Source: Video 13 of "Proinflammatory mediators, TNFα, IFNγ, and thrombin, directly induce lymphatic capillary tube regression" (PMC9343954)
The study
The authors grow human dermal lymphatic endothelial cells (LECs) as tube networks in serum-free 3D collagen or fibrin gels, and test how proinflammatory mediators and drug mixtures act on these networks.

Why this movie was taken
It is one of a set comparing drug mixtures. LECs in fibrin formed tubes for 48 h with five growth factors and the drugs forskolin, IBMX, SB239063 and tubacin. TNFα (10 ng/mL), IFNγ (10 ng/mL) and thrombin (1 µg/mL) were then added with the FISTchSB mixture: forskolin and IBMX (raise cAMP), SB239063 (p38 inhibitor), TCS HDAC6 20b (HDAC6 inhibitor, replacing tubacin) and SB415286 (GSK3β inhibitor). Single panel, monochrome transmitted light, no fluorescent marker; 10x objective, one image every 10 min, 48-72 h of culture, shown at 12 frames/s. No scale bar or clock is visible.

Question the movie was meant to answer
What happens to the LEC tube network over this day with the mediators and this drug mixture present?

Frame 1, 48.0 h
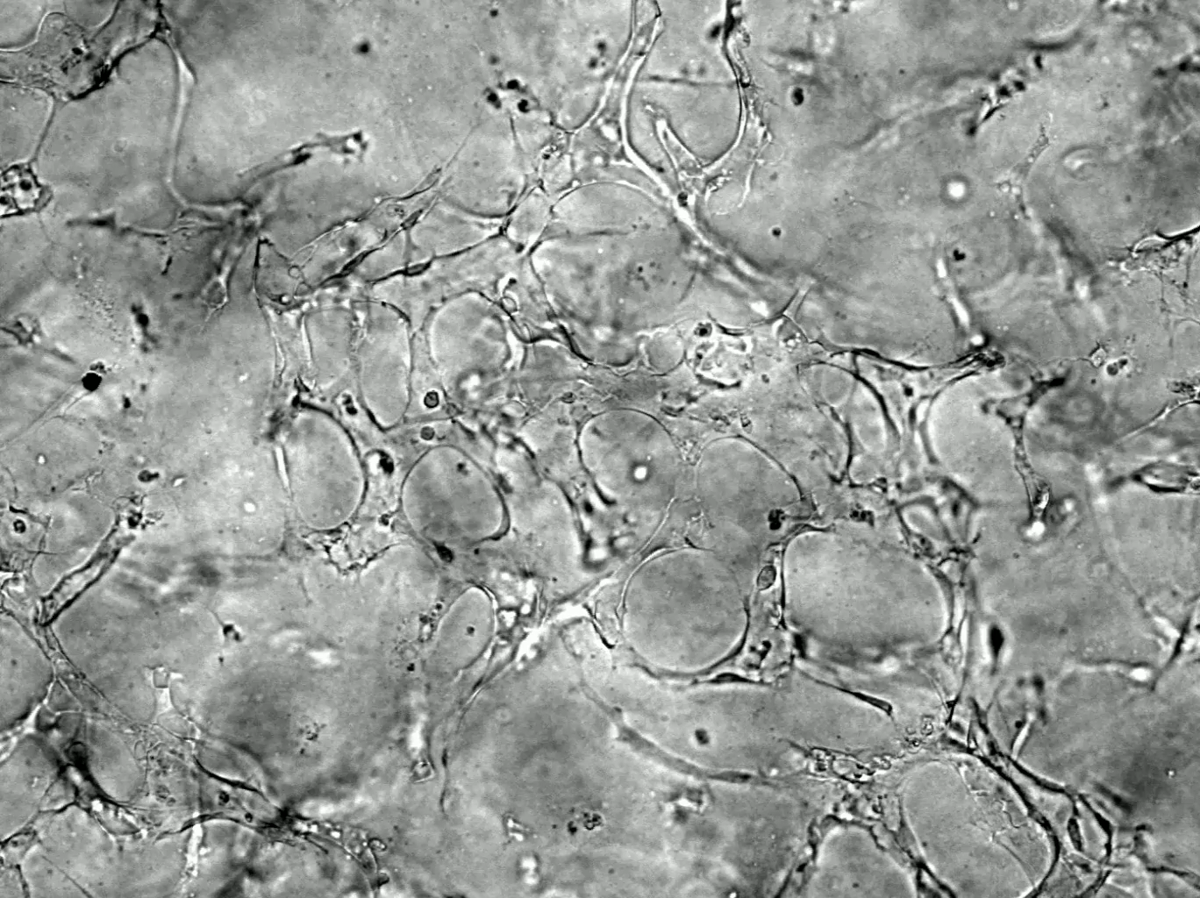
The lymphatic endothelial cells have joined into a branched, multicellular network through the fibrin, the product of 48 h of growth factors plus cAMP-raising, p38-inhibiting and HDAC6-inhibiting drugs. In such tubes, cell-cell junctions hold the wall together, adhesions anchor it to fibrin, and microtubules and actin balance extension against contraction.

The mediators now challenge that balance. In other endothelia, TNFα and IFNγ drive inflammatory signalling, loosen junctions and can promote death, while thrombin activates RhoA-driven contraction. Forskolin and IBMX should oppose this by strengthening junctions and lowering Rho activity. SB239063 blocks p38 stress signalling, the HDAC6 inhibitor should preserve acetylated microtubules, and SB415286 may stabilise microtubules and β-catenin. The test is whether together they preserve the tubes.

At the start the network is intact and well connected: long paired walls run into branch points, and cells line smooth, rounded outlines in the centre. Those ovals are probably fibrin islands encircled by wide, merged tubes, since round cells or cell remnants sit in the spaces between them, but without a lumen marker they could be lumens themselves. Slender tips still reach into open gel, and scattered rounded bodies and granular clumps suggest some cells had already died or failed to integrate. Blurred branches lie at other depths.

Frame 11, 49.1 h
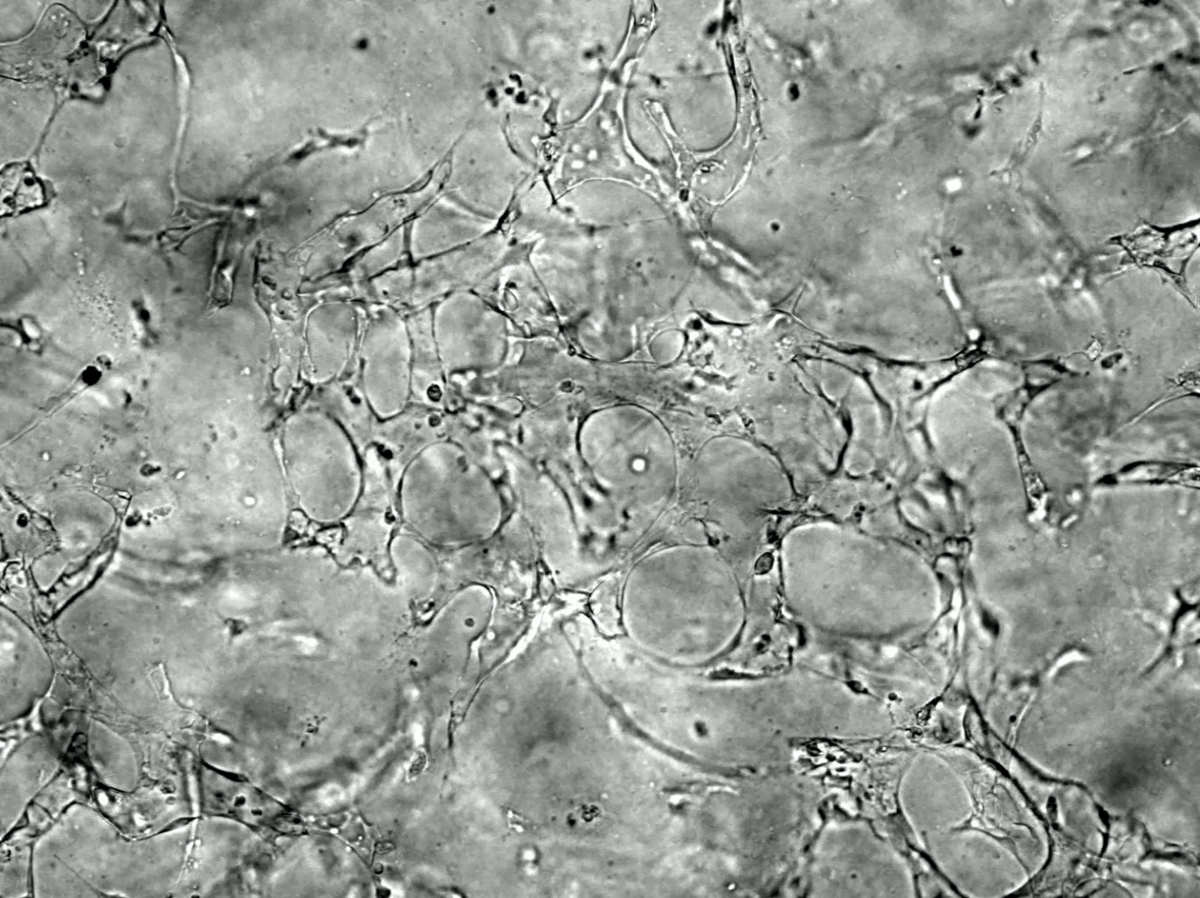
Over the first hour the lymphatic endothelial cells keep the core of their network but withdraw or detach at several weak points. Near the right edge, a thin branch and its neighbour part between about 48.3 and 48.6 h. The freed ends then draw back, one into a compact, dark, star-shaped cell and the other into a short, curled stump. Below the large central oval, a slender tip shortens into a small rounded body. Such quick recoil suggests that the branches were under tension and that adhesion failed or contraction briefly won. Thrombin-driven RhoA activity is a plausible cause, but ordinary remodelling would look the same: a companion fibrin field kept in the original drug set (forskolin, IBMX, SB239063 and tubacin) without mediators also retracts tips and thin links in its first hours.

Elsewhere the cells are still active. At the upper branch point they spread into a broader sheet containing round vesicles, and at the lower right strands now cross a rounded space. The main ovals and trunks hold their shape, so there is no general contraction. A vesiculated cluster near the centre loses its shape, possibly collapsing or dying, though focus also shifts slightly.

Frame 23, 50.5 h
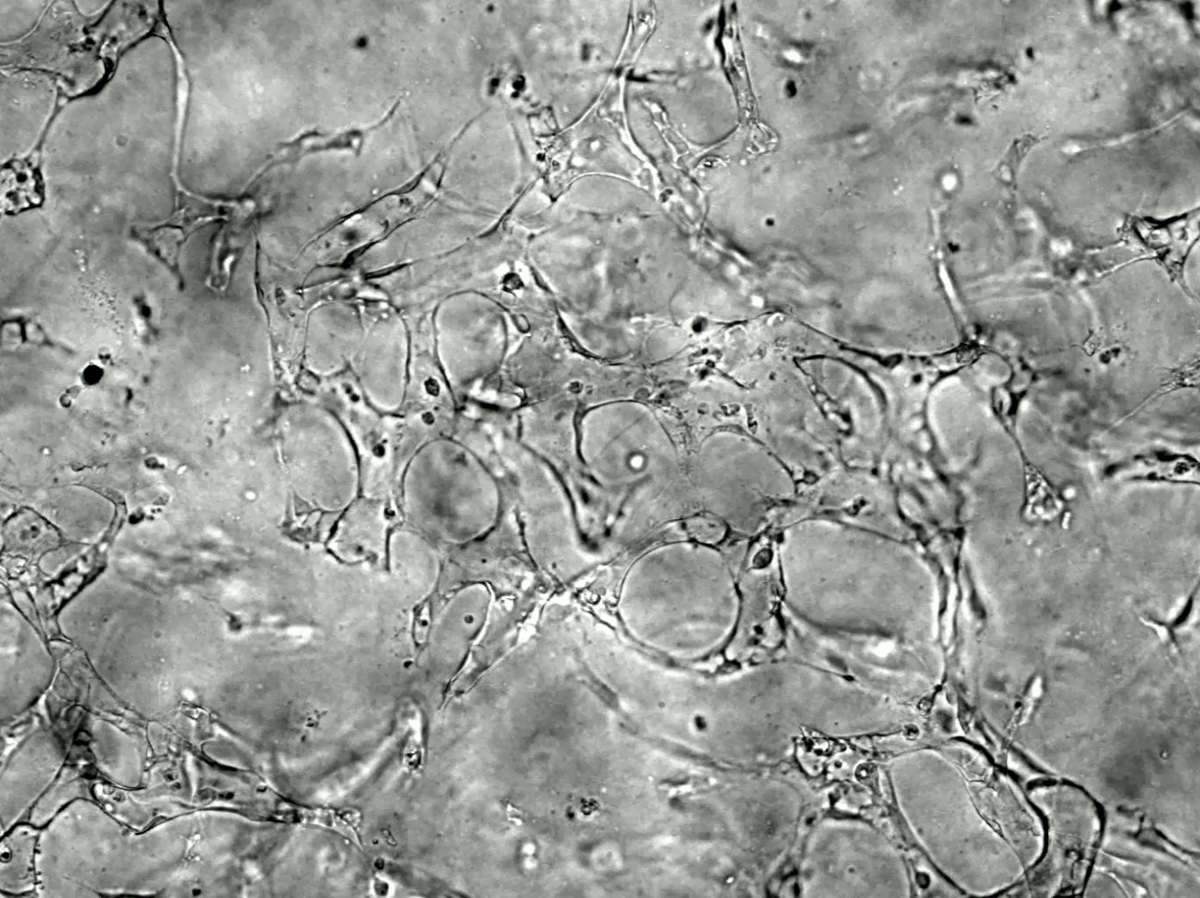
The lymphatic endothelial cells are now losing thin partitions and slender strands while most thick trunks hold, so the network simplifies rather than contracting as a whole. Between about 49.6 and 49.8 h the narrow wall separating two small ovals on the left gives way, leaving one wider space. More slowly, the wall between the two upper central ovals thins into a granular line as cells there withdraw or loosen their junctions and adhesions. Toward the upper branch point, the cross-link between the upper-left tubes and the strand beside them is lost by about 50.1 h, and that strand, which runs to the branch point, draws out to a thread by 50.5 h.

One cell above the central ovals looks as if it is dying: it becomes granular and bleb-like by 49.3–49.6 h, then condenses into a compact dark body by 49.8 h and stays that way. This resembles apoptosis, which TNFα plus IFNγ could drive, though no death marker confirms it.

Remodelling continues alongside the loss: cells above the lower central oval form small rounded compartments, and the branched strands across the lower-right space reduce to one. The curved strand below the centre also fades near its hub, but focus may contribute.

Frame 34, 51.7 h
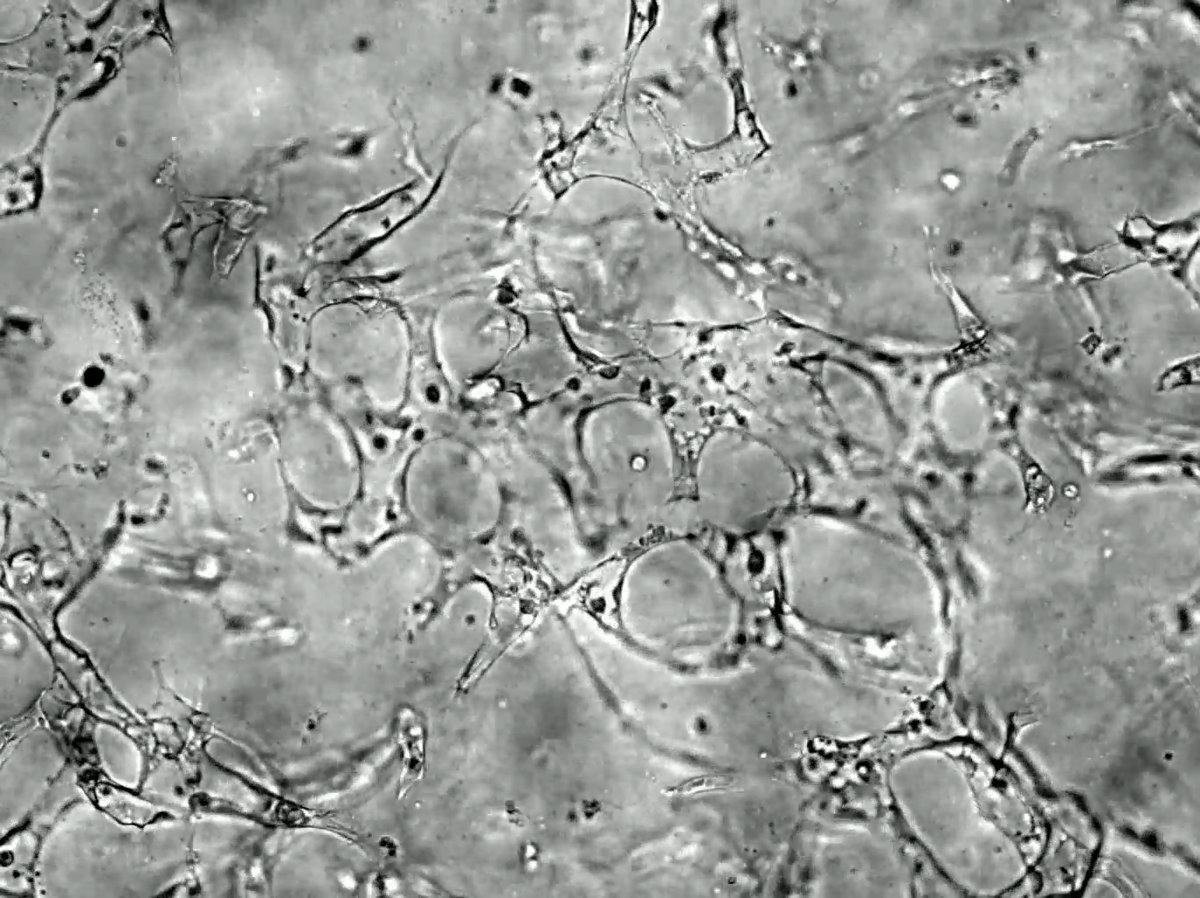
The lymphatic endothelial network is still coming apart at its thin links, and one loss is abrupt. The long strand joining the upper-left hub to the cell cluster below it holds until 51.6 h, then is gone by 51.7 h, leaving a short pointed stub at the hub, a few granules along its former path and a frayed cluster. That fits a tensioned bridge whose junctions or adhesions gave way within one imaging interval; focus also shifts in this frame, but would not readily explain the altered cluster. More gradually, the strand from the upper-left tubes to the upper branch point, already a thread, has parted by about 50.9 h, separating those two parts of the network.

Between 50.9 and 51.1 h, the cell forming the left wall of the small oval below centre collapses into granules, opening the oval, while a spur beneath the left ovals retracts into a smooth edge. The granules suggest death or fragmentation; the spur looks more like withdrawal. The strand across the lower-right space is also no longer visible.

Cells still close spaces: at the right-hand junction, where the right trunk ends, one outline becomes a smaller rounded oval. The curved strand below the centre reaches its hub again by about 51.2–51.7 h, by re-extension or better focus, and the upper central partition persists as a granular strip.

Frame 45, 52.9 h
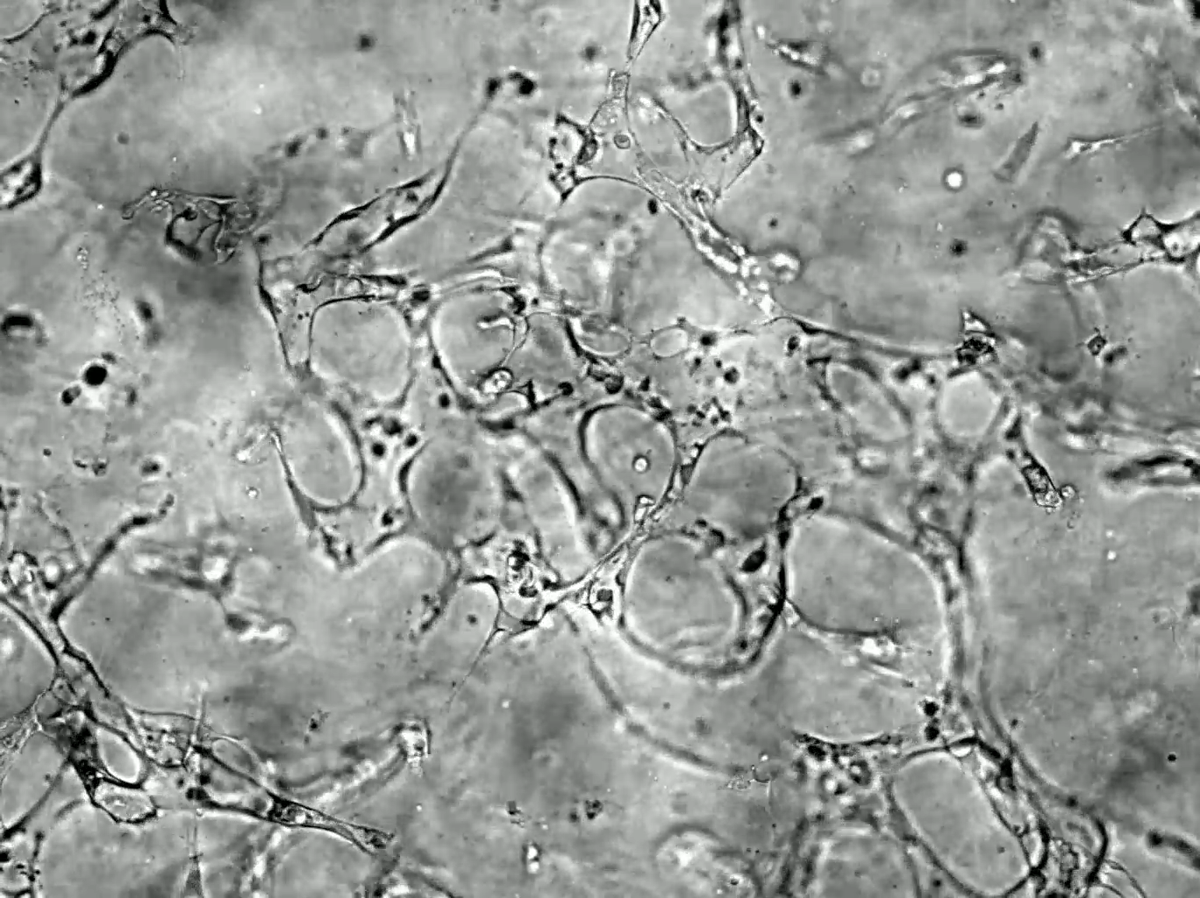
The lymphatic endothelial cells can still rebuild links while losing others. Between the two upper central ovals, the frayed partition extends downward from about 51.9 h, meets the wall of the lower central oval by 52.1–52.3 h, and straightens into a slender diagonal strand leading to the central hub by 52.9 h. This fits protrusion, new contact and then tension along the join, although junctions are not labelled; at least part of the partition was therefore living cell.

Nearby, cells open a thin strand into a small rounded compartment. At the upper left, a slender process lengthens to reach a dark body.

Retraction continues too. The upright tip above the right-hand junction draws down steadily from 51.7 h and is a compact dark cell with only a short spike by 52.9 h, a gradual withdrawal rather than a snap. The broad spur below the hub narrows to a thread, probably a retraction fibre. The drugs may preserve enough cytoskeletal and junctional function for local repair, but they do not stop pruning, and this field alone cannot isolate their effect.

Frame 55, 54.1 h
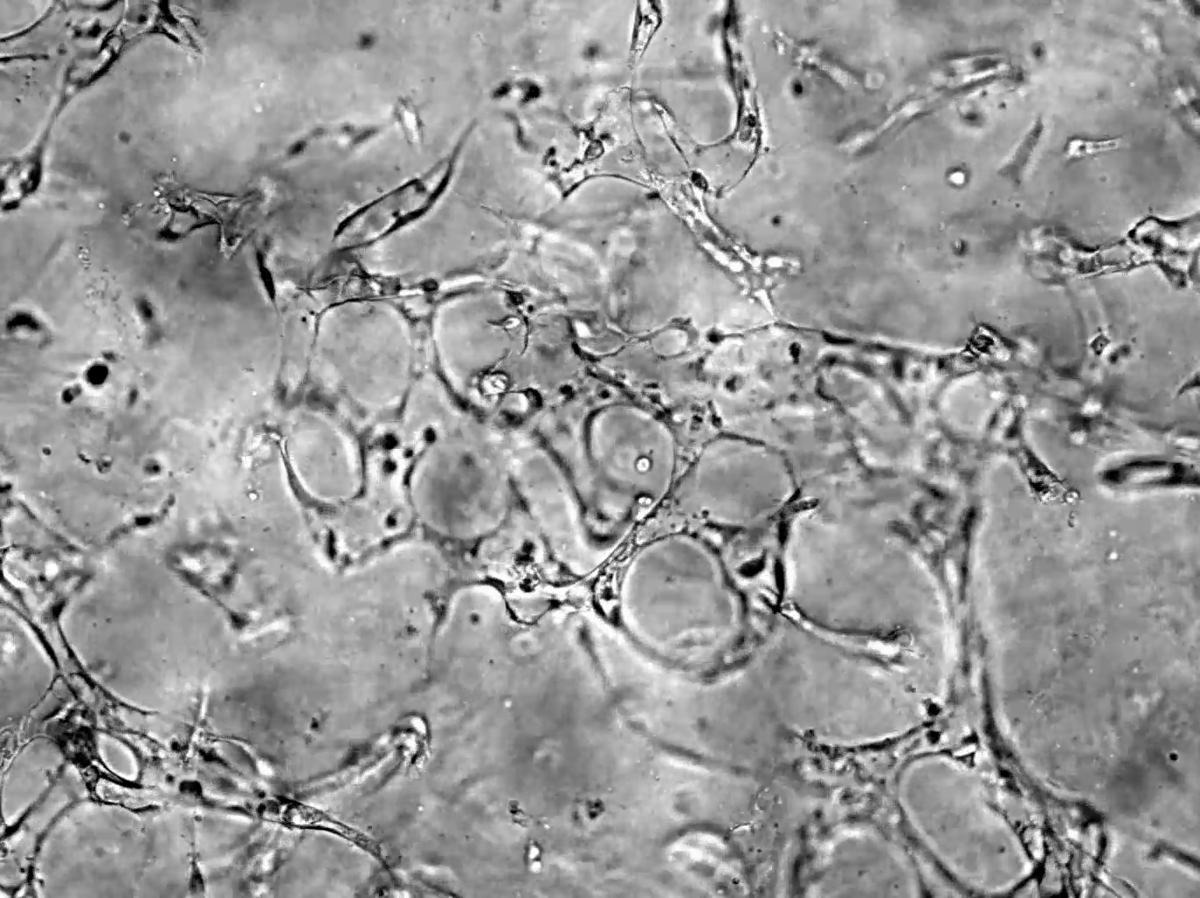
The lymphatic endothelial cells are now losing walls of the network itself, not only its thinnest links. The strand roofing the large oval beside the right trunk lets go at its central end by about 53.3–53.5 h. The freed cells shorten toward the trunk over the next half hour, ending as a frayed clump, while a short spiky stub stays at the central junction. One-sided release followed by slower withdrawal suggests that adhesion or a junction failed first and actomyosin contraction then drew the cells in, rather than death in place. Inside the same oval, the process reaching toward the trunk loses its fine distal link and becomes a thick, blunt arm.

At the upper left, the slender process beside the hub gathers into a dark spindle and loses the strand that ran from its lower end down the oval's outer side. By 54.1 h it is an isolated spindle-shaped cell that still points toward the dark body; the adjoining hub wall thins too. The rebuilt central diagonal strand still holds, and the lower central oval becomes rounder and stays enclosed, so the central core remains more stable than its surroundings.

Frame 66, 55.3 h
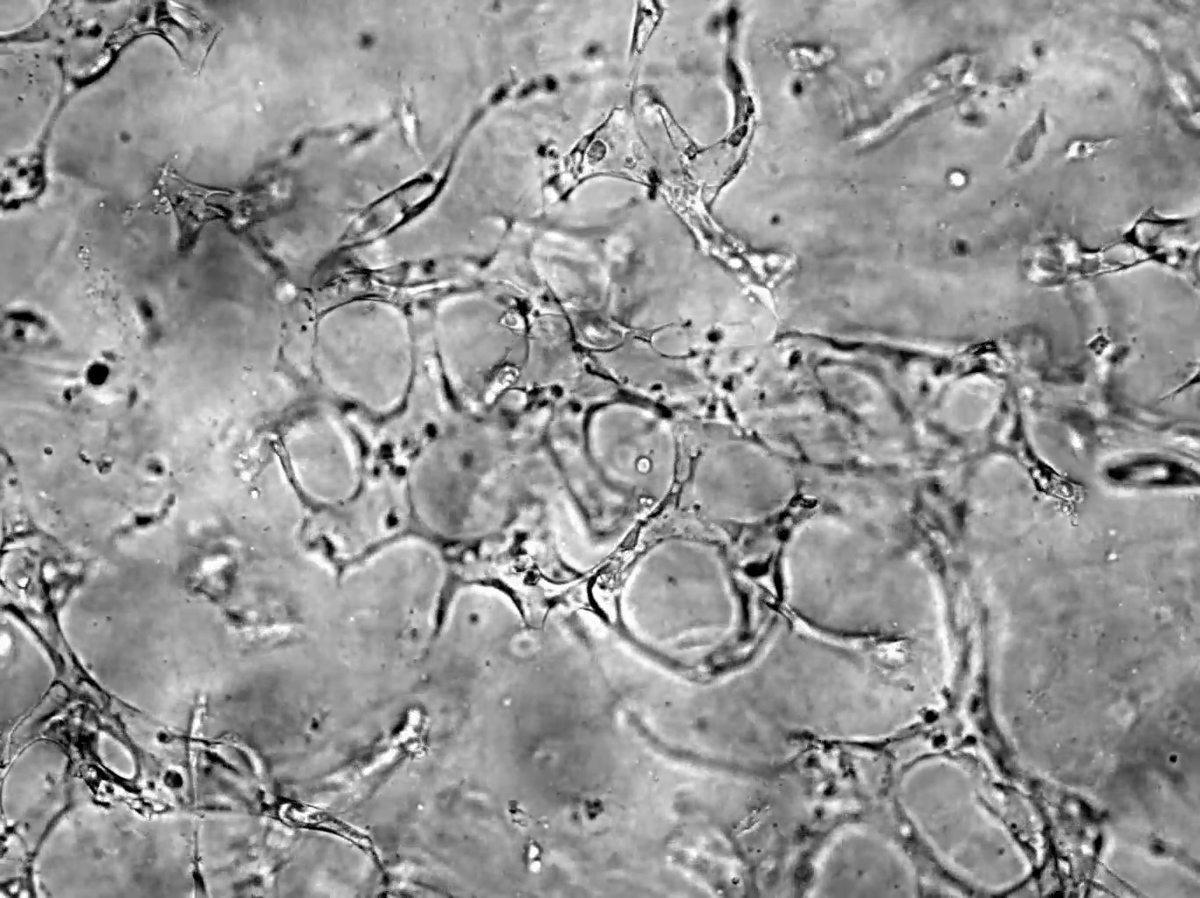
The lymphatic endothelial cells spend this hour mostly reconnecting. The isolated spindle-shaped cell at the upper left re-extends, spans between the dark body and the hub by about 54.7–54.9 h, and by 55.3 h forms a continuous beaded strand, its base merging with the hub wall. This points to renewed protrusion and adhesion, needing actin assembly and probably supported by microtubules.

At the upper-right junction, the upper branch point of the first hour, granular processes spread into a thin, vesicle-containing sheet. The long trunk descending from it toward the right-hand network, broad and paired-walled at 48 h, now reaches that network only through a tapered point. In the centre, a hooked process lengthens into a wall enclosing a small compartment, and the rebuilt diagonal strand broadens into a web at its upper end.

Unanchored cells at the upper right keep changing shape: the small spindle shortens by about 54.3 h, stretches out again by 54.7 h and is compact once more at 55.3 h, while the longer cell shortens only slightly. They look motile and repeatedly re-adhering rather than failing, so this hour gives no evidence that isolation from neighbours harms a cell.

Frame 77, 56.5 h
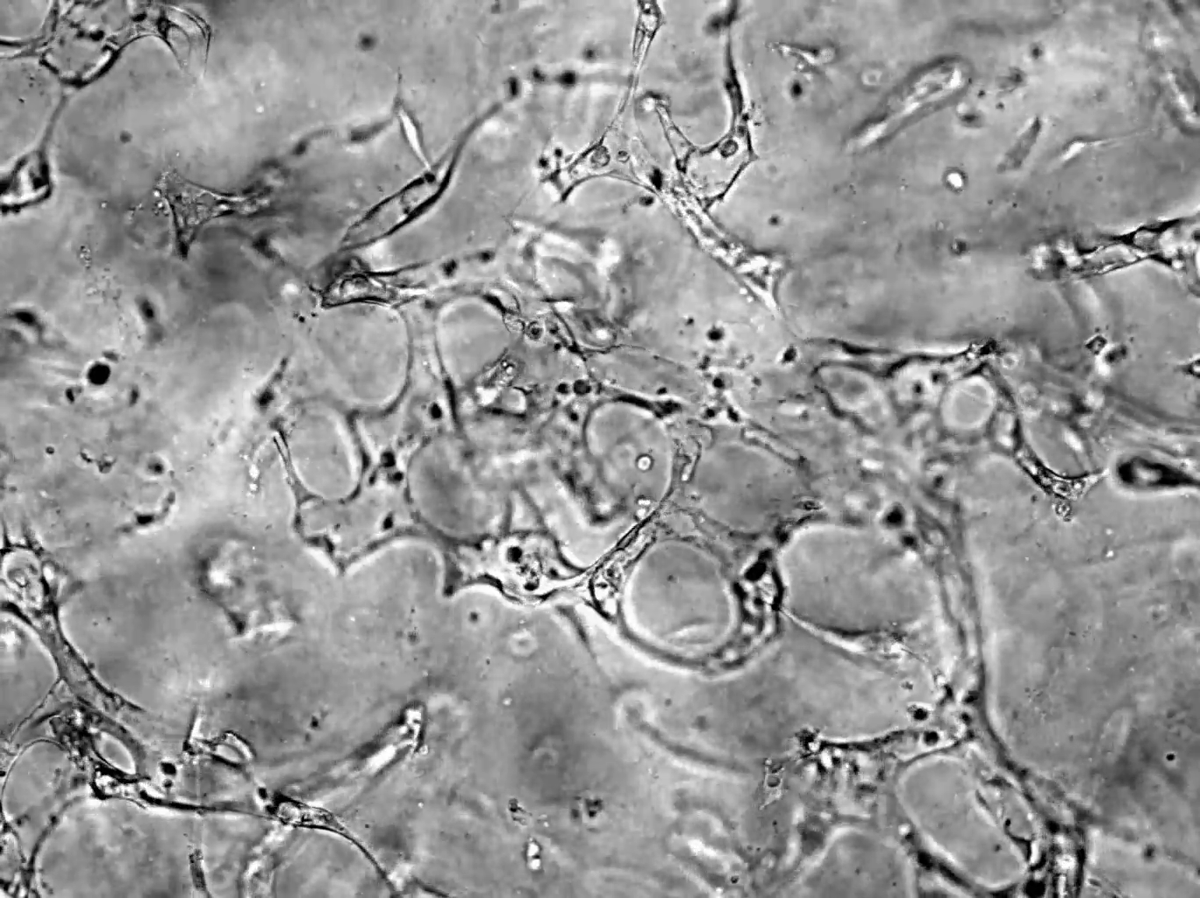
The lymphatic endothelial cells lose another outer wall and nearly lose a main trunk's contact while reinforcing links elsewhere, so turnover continues rather than ending in collapse. The thin left wall of the upper-left oval still nearly spans the gap at 55.7 h, is broken by about 55.9–56.1 h and is then gone, leaving a dark, elongated remnant below. The hub cells above bunch into a denser mesh. Failed adhesion followed by recoil is likely, though death of the wall cell is possible. The long trunk from the upper-right junction comes off the right-hand network at its tapered tip by about 55.6–55.9 h, and by 56.5 h only a fine thread rejoins it. Below the central hub, pointed spurs draw in and leave a smoother edge, consistent with actomyosin tension along that border.

Cells also close gaps. From about 55.7 h a beaded strand again roofs the large oval between the core and the right trunk, though focus helps it show. Inside that oval, the blunt arm sends a fine process to the right trunk, regaining the reach it had lost. The compact spindle at the upper right re-elongates, so its shortening was again reversible.

